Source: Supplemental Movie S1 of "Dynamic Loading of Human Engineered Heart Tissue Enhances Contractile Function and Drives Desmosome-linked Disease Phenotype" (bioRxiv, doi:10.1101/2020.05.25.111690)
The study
The authors mix human stem cell-derived cardiomyocytes (90%) and adult human ventricular cardiac fibroblasts (10%) with collagen and Matrigel, and cast them around an elastic silicone (PDMS) strip. The strip loads the tissue and also serves as a force gauge. They compare strip thicknesses and constrained or free culture.

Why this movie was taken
It illustrates the contractility assay. One end of the strip is held in a PDMS block and the other is free, in Tyrode's solution at about 37°C, filmed with a DSLR camera on a stereomicroscope. Left, "Raw Video": greyscale view with cardiac tissue, PDMS strip and PDMS block labelled; this panel is blank in the last usable frame. Right, "MATLAB Processed": the same view, with the detected tissue and strip in red and yellow lines apparently marking the tissue ends and the length between them. Red is a software mask, not fluorescence. Cell line, strip thickness, culture condition, frame interval and scale bar length are not given for this movie.

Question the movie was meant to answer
How do tissue length and strip shape behave over time, and can the software measure them from video?

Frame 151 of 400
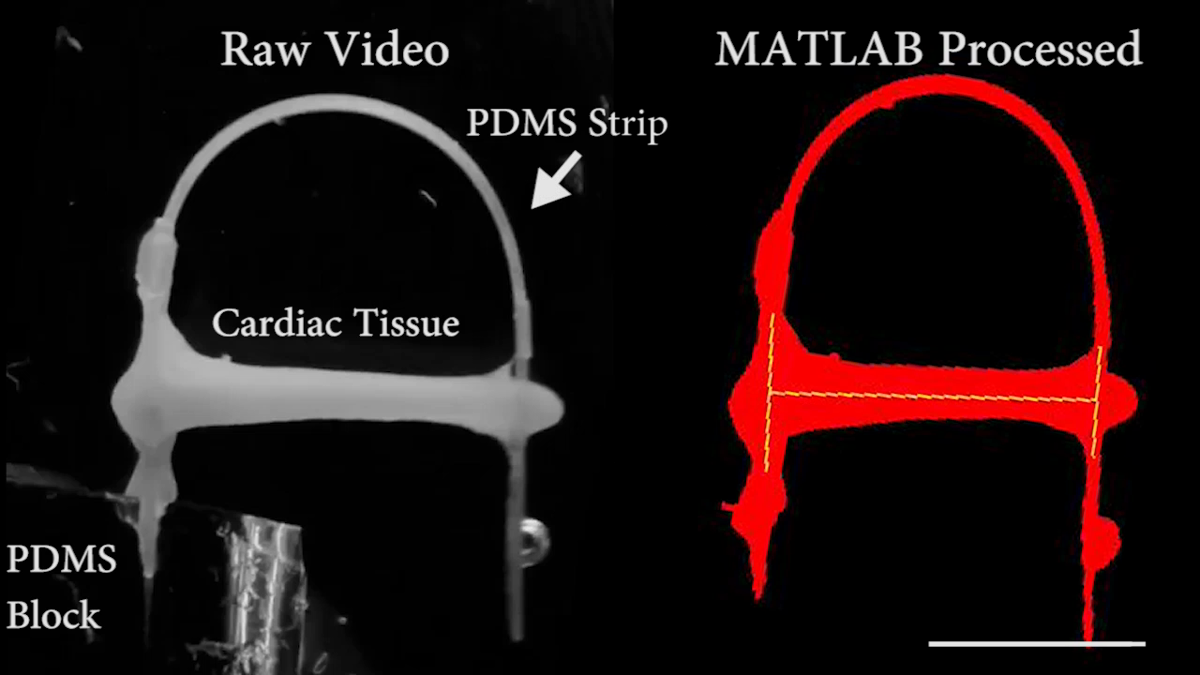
This engineered human heart muscle is a band of stem cell-derived cardiomyocytes and cardiac fibroblasts in a collagen-Matrigel matrix, spanning the two legs of a bent silicone strip. In such tissues, an action potential lets calcium into the cardiomyocytes and triggers further release from the sarcoplasmic reticulum. Calcium binding to troponin then allows myosin to pull on actin, and cell junctions and matrix pass the force to the strip. The strip acts as load, return spring and force gauge: with one leg held in the block, shortening should draw the free leg inward, and the strip's recoil helps re-lengthen the tissue as calcium is cleared.

The tissue is already under tension, since it holds the strip in a deep arch. Its waist is slim and flares around each leg, as expected of a gel compacted by its cells, probably with a large fibroblast contribution.

The two panels show the same mechanical state at different display proportions: the processed outline is about a tenth narrower and slightly taller throughout, while the lean of the free leg and the level of the tissue match. The size mismatch therefore says nothing about contraction. In both, the free leg is nearly parallel to the held one, leaning slightly inward, but one image cannot show whether the muscle is resting or shortening, or whether its beat is spontaneous or paced.

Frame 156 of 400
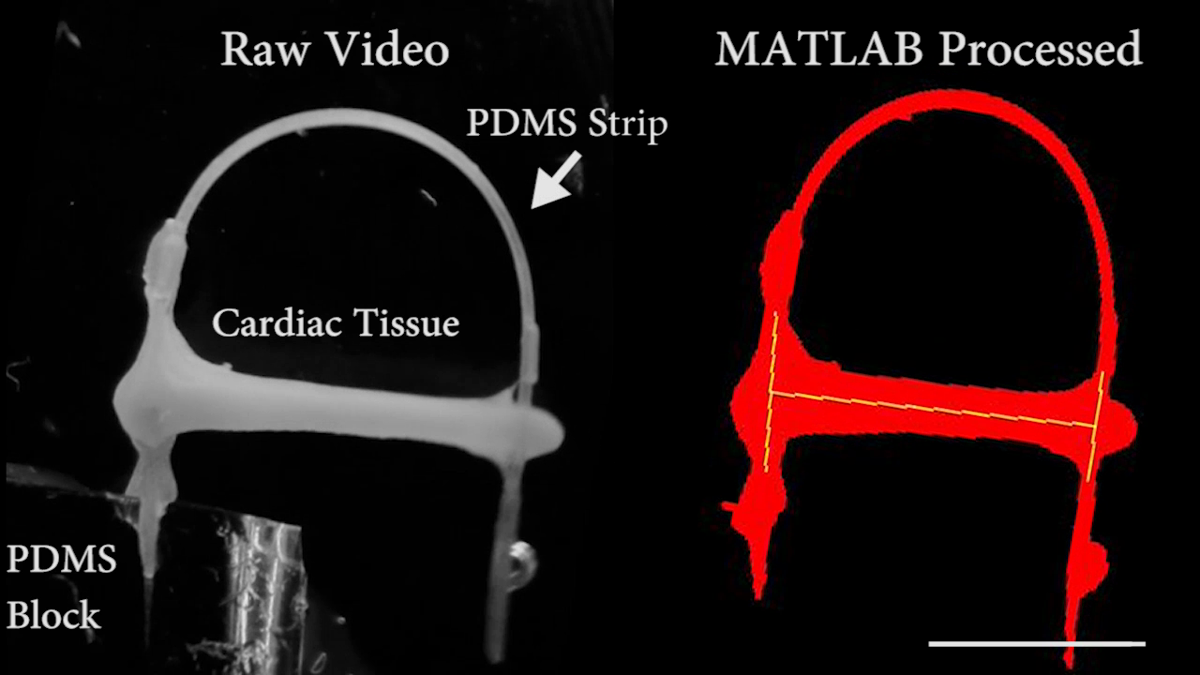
The muscle is probably passing through the peak of a contraction. Its length falls by a last 1% or so over the first three frames, slows to a stop, and has just begun to lengthen by the current frame; the free leg in the raw view moves inward and back in the same order. Such slowing and reversal is what a twitch should show as cross-bridge recruitment ends and detachment starts to win, with the strip waiting to pull the tissue out.

Meanwhile the loaded loop swings about the held leg. The free end drops, its lower leg tips inward, and the arch leans and sinks, so the tissue axis tilts by about five degrees, peaks one frame before the current one, then starts to reverse. With so little length change during it, this swing is close to a rigid rotation. The flexible held leg probably yields as the tissue's pull shifts the loop, and the loop's inertia and drag in the surrounding fluid make the rotation trail the shortening. Bath movement cannot be excluded from one swing.

Both panels shorten and swing together and keep the same size mismatch, which fits a display-proportion difference.

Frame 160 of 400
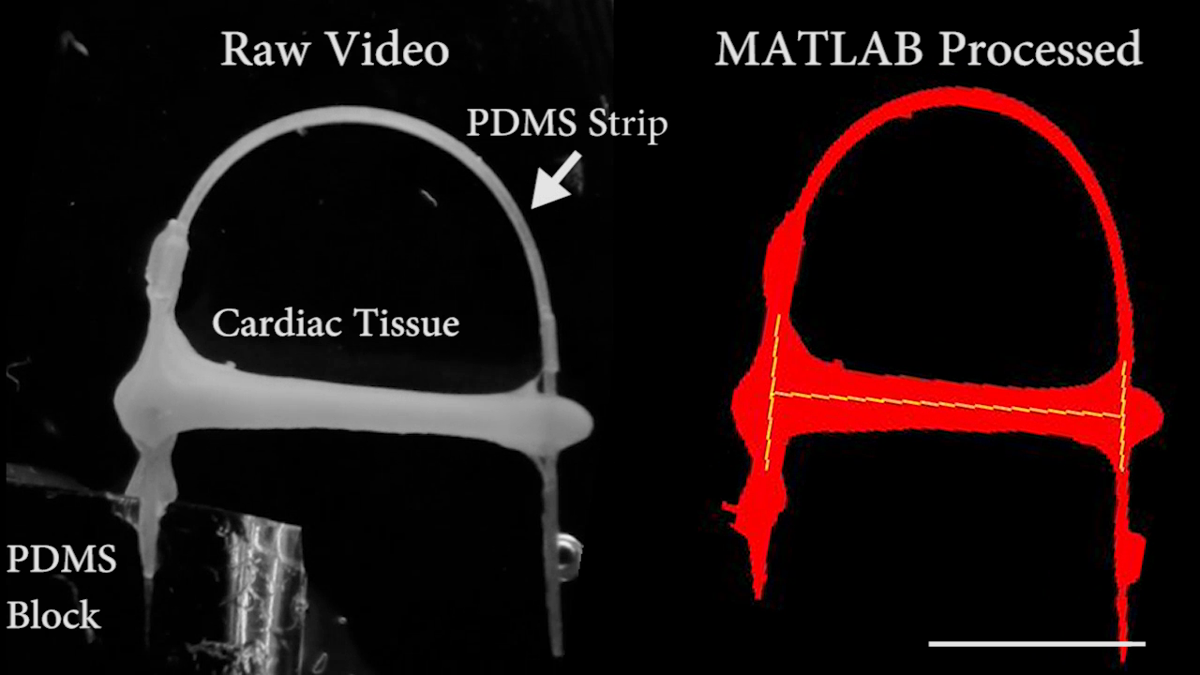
The muscle is most likely relaxing. Its traced length grows by about 8%, fastest mid-interval and then levelling off, while the free leg moves outward and straightens and the arch widens. The waist also thins by a few percent, about what a nearly constant-volume tissue should do when it lengthens this much, so the re-lengthening is real and not a change of viewing angle. In cardiomyocytes, SERCA and sodium-calcium exchange clear cytosolic calcium, troponin switches off and cross-bridges detach. The bent strip's stored elastic energy can then pull the tissue out until passive matrix tension balances it.

The loop has only partly swung back: the tissue axis keeps a tilt of three to four degrees although length has nearly levelled off, so the rotation trails the muscle. The bead on the free leg is cut off by the edge of the recorded field as the leg moves outward, which is not a twist of the leg.

This supports reading the earlier near-constant-length swing as the top of a contraction. Both panels lengthen together and keep their mismatch, supporting a display-proportion difference. One relaxation cannot reveal beat rate or pacing.

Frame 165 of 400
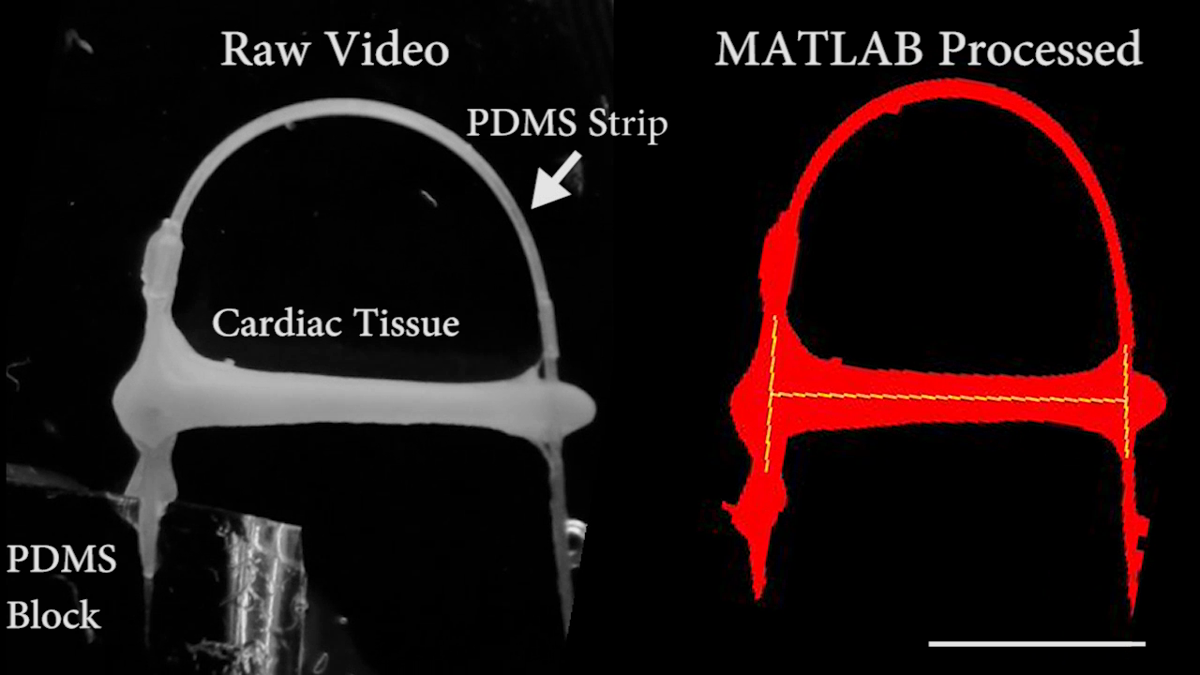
The muscle has probably finished most of its mechanical relaxation and is resting near its longer length, while the loop recoils around it. Traced length rises only about 1%, yet the tissue axis rotates from nearly four degrees of tilt to nearly level. The free end rises, the arch crown lifts slightly and the lower free leg tips outward. This movement is fastest mid-interval, peaks just before the current frame and then starts to reverse.

With so little length change, cross-bridge shortening is an unlikely direct driver. More likely, elastic energy and momentum left from the re-lengthening carry the flexible strip past balance, with strip stiffness pulling it back and fluid damping it. Bath motion remains possible. The free leg now ends in a point and its bead looks narrow only because they reach the edge of the recorded field.

The loop therefore swings both at the short end and at the long end of the cycle, each time after the length change is largely over. That fits a passive loop lagging behind an active muscle. No new beat is evident.

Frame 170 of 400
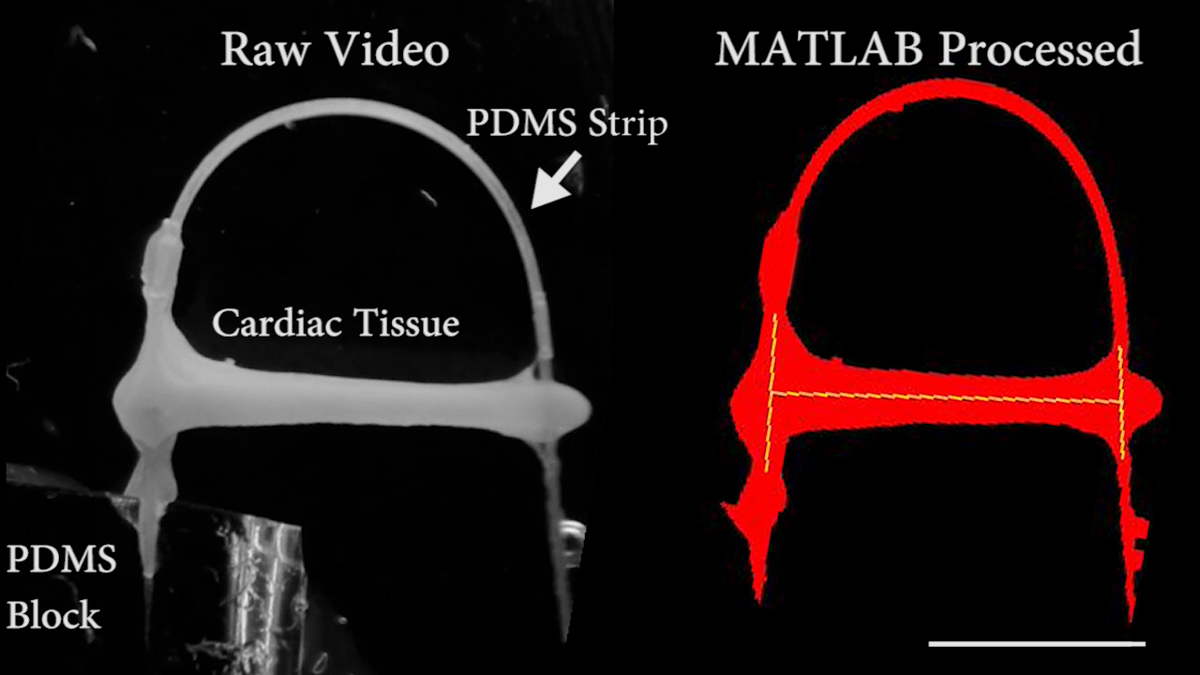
The muscle has probably ended its rest and begun a new contraction. For most of the interval it holds its long, diastolic length while the free end sinks only slightly, so the leftover swing has largely died away, as expected for a light strip damped by fluid. Then, over the last two frames, the free leg moves inward at increasing speed and traced length falls by just over 1%. The raw tissue's free end shifts the same way.

The change is small but several times the tracing jitter at rest, and tilt cannot explain it: the axis rotates by only about half a degree. The waist also begins to thicken very slightly, as a shortening tissue should.

A delay followed by accelerating shortening fits calcium rising across coupled cardiomyocytes and recruiting cross-bridges, whose force must overcome the strip's preload and matrix slack before the leg moves. The arch crown has barely responded, and what triggered the beat is not visible.

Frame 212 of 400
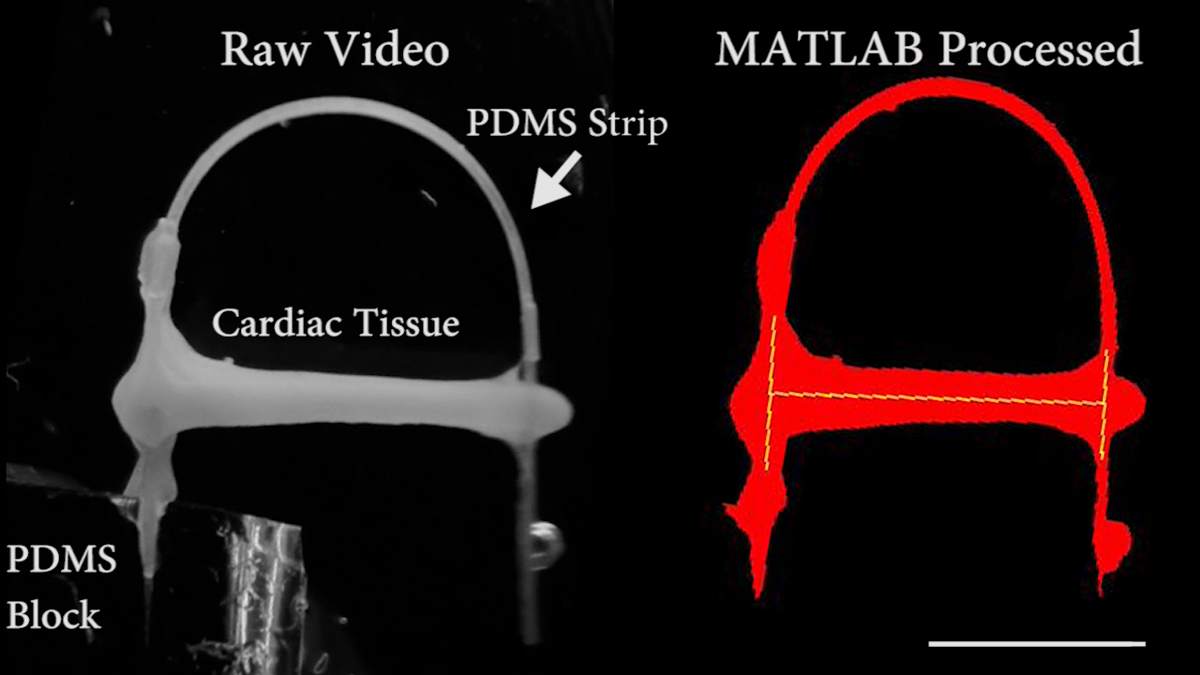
The muscle is beating rhythmically and is again in early contraction, which confirms the onset suspected in my last note. From similar early shortening to the next takes about 20-21 frames, so two beats separate these images. The current tissue is between 4% and 5% shorter than before mainly because it is further into its twitch.

Within the latest beat, traced length falls between 9% and 10% from its resting maximum, stays short briefly, then recovers and holds a plateau before the next rapid inward pull. The waist thickens and thins in step, as expected of a tissue that keeps its volume. Each return to nearly the same resting length argues against visible slack or contracture over these beats. It fits calcium release and clearance repeating in coupled cardiomyocytes, with the strip restoring length, though calcium is not imaged and the pacemaker or pacing source remains unknown.

The free end drops mostly after shortening is under way and does so at the same phase each beat, with the tilt peaking about two frames after the tissue is shortest. Contraction is therefore the likely driver of the swing, and independent bath motion an unlikely one.

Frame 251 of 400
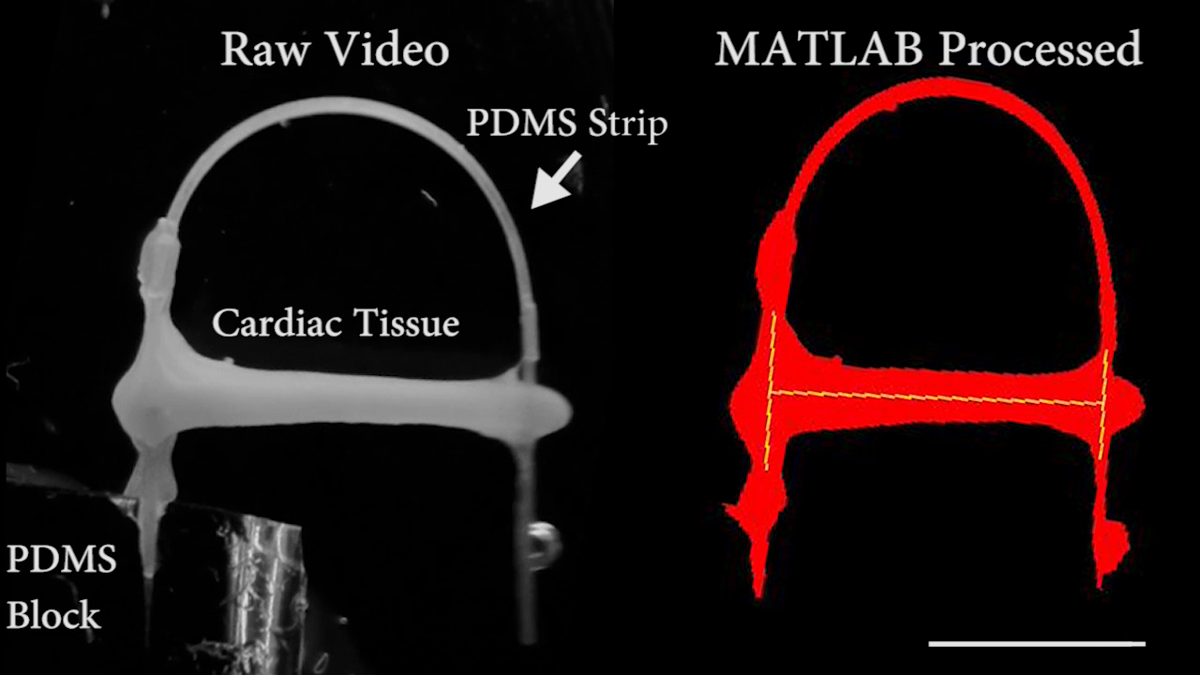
The muscle keeps a steady beat, with no visible drift in its mechanical state. It is again in early shortening, with almost the same length, tilt and inward lean of the free leg as in the previous frame. These matching phases lie 39 frames apart, or two beats of 19-20 frames each. Resting length also recovers within measurement error, so this short interval gives no sign of fatigue or incomplete relaxation. Such regularity fits either one dominant pacemaker region or external pacing.

Each cycle is asymmetric. The tissue holds its long resting length, then in the current beat loses about 6% within three frames. In the beats completed just before, peak shortening is reached in five to six frames, whereas the full return takes about eight, with most of it done in five. Rapid calcium release and well-coupled cardiomyocytes probably produce the fast pull. Calcium removal, cross-bridge detachment and strip recoil probably set the slower return.

The free end sinks lowest near the end of the short phase and remains low as re-lengthening begins, then levels out. The loop's rotation therefore lags the muscle, supporting contraction as its driver.

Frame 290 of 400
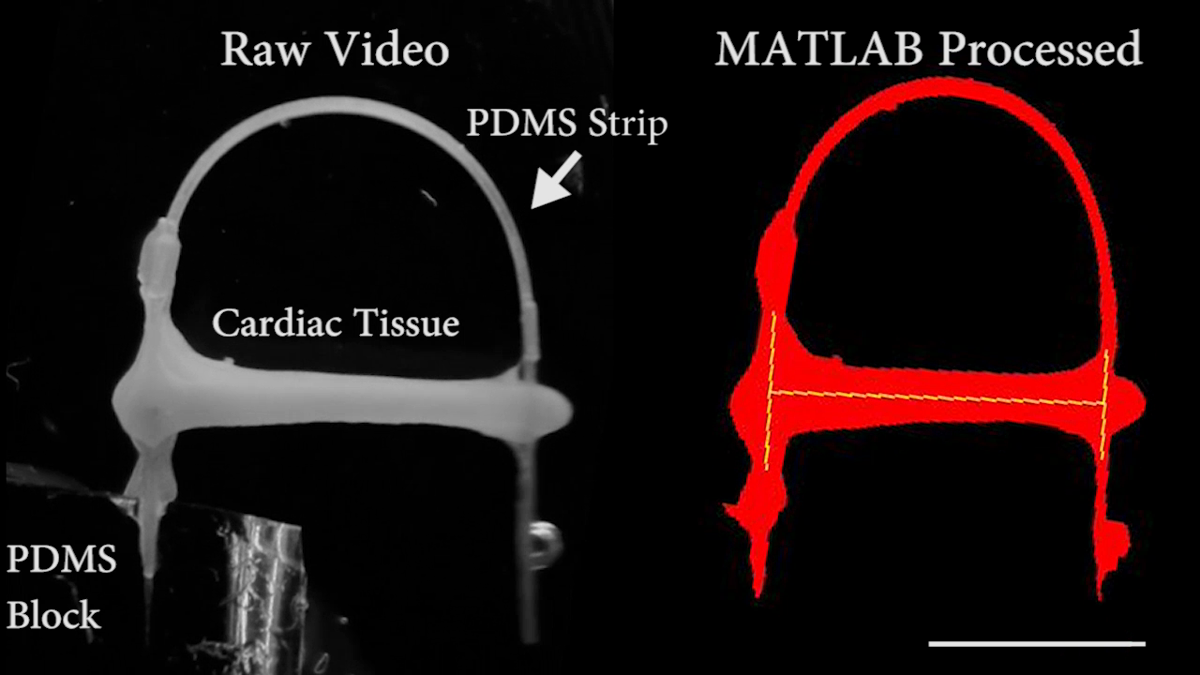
The muscle keeps its steady beat and again returns to early shortening 39 frames later, two beats by the established interval. Traced length differs from the previous frame by no more than about 1%, and the free leg is marginally further out, so this contraction has probably been caught a fraction of a frame earlier rather than weakened. Repeated peak shortening of roughly 9% and a full return to rest suggest that calcium cycling, passive tension and the strip's preload are stable over this span.

The slower return is again plain: re-lengthening takes about eight frames in full, against five to six for shortening, and the long plateau lasts only around five. Cross-bridges may therefore detach gradually while the strip pulls. In other stem cell-derived cardiomyocytes, the lack of a regular T-tubule network makes the calcium signal both rise and decline more slowly than in adult cells (PMC5808345). That could lengthen the return, though it does not by itself explain why the pull is faster. The strip's lagging swing, lowest after re-lengthening has begun, could also shape this return.

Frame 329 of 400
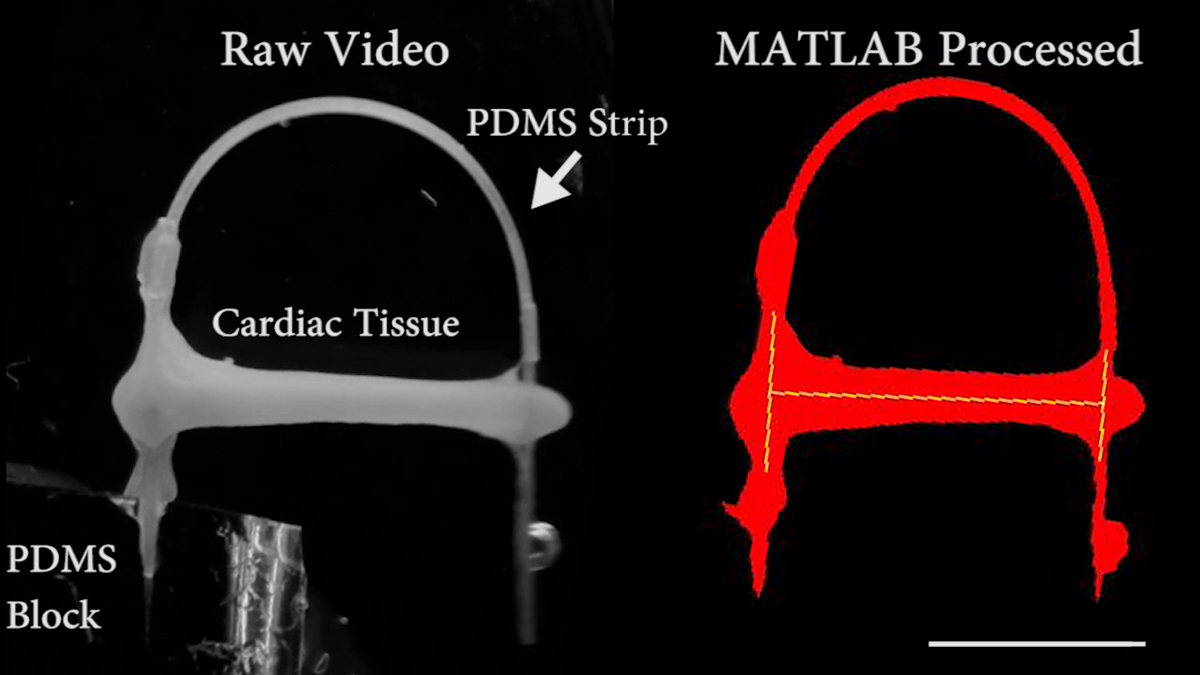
The muscle is working in the same mechanical state as before. It is again caught in early shortening 39 frames (two beats) later, with tilt and free-leg lean nearly unchanged and traced length within about 0.3%. Both contractions that peak in this interval shorten the tissue by between 9% and 10%, so strong and weak beats are not alternating here. In the later of them the free end sinks lowest just after peak shortening. Most re-lengthening then occurs within about five frames, ending in a plateau near the earlier resting length. Calcium release and removal, and the balance between tissue tension and strip recoil, therefore show no sign of drifting.

Beat timing is less rigid than the matching images suggest: the two intervals differ by about a frame, near 20 and then 19, while the contracted phase lasts almost equally long in each. The pause between beats is what varies. Spontaneously beating aggregates of stem cell-derived cardiomyocytes also vary from beat to beat (PMC6403385), so this leans slightly away from fixed-rate pacing.

A speck adrift in the bath moves steadily past inside the loop throughout, so the fluid is not sloshing with the swing and the clip is not a repeated beat.

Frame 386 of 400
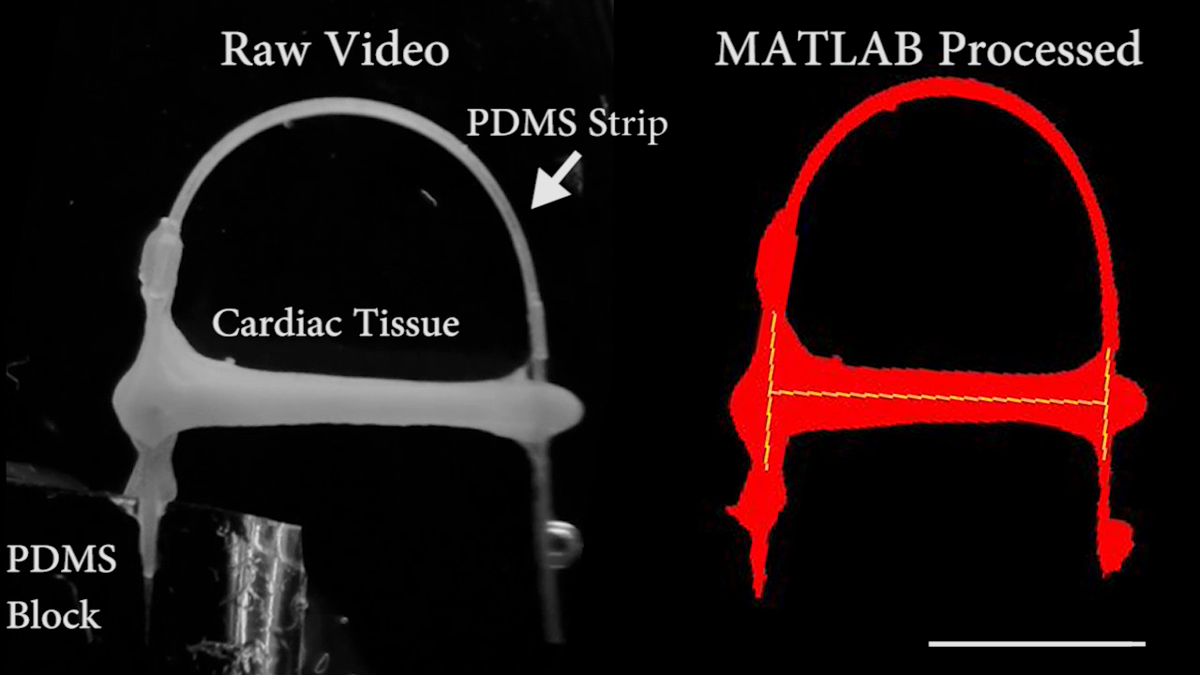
The muscle again shows no sign of alternating strong and weak contractions. About 57 frames, or three beats, separate these images, and the three successive contractions that peak between them all shorten the tissue by 9% to 10%, matching within about 0.3% of length. The free end sinks lowest just after each peak. The tissue then does most of its re-lengthening within about five frames, before resting near its earlier maximum. Calcium release and removal are therefore probably similar on successive beats, although calcium itself is not imaged.

The muscle is now in the early shortening phase of the next beat, about 5% below resting length after two to three frames of inward pull. It remains slightly longer than in the previous frame, probably because it is a fraction of a frame earlier in its twitch rather than weaker. Resting length has not drifted, so slackening and contracture remain unlikely.

The beat interval lengthens across these beats from just under 19 to nearly 20 frames. A change this size fits a spontaneous pacemaker region better than fixed-rate pacing, though no trigger is visible.

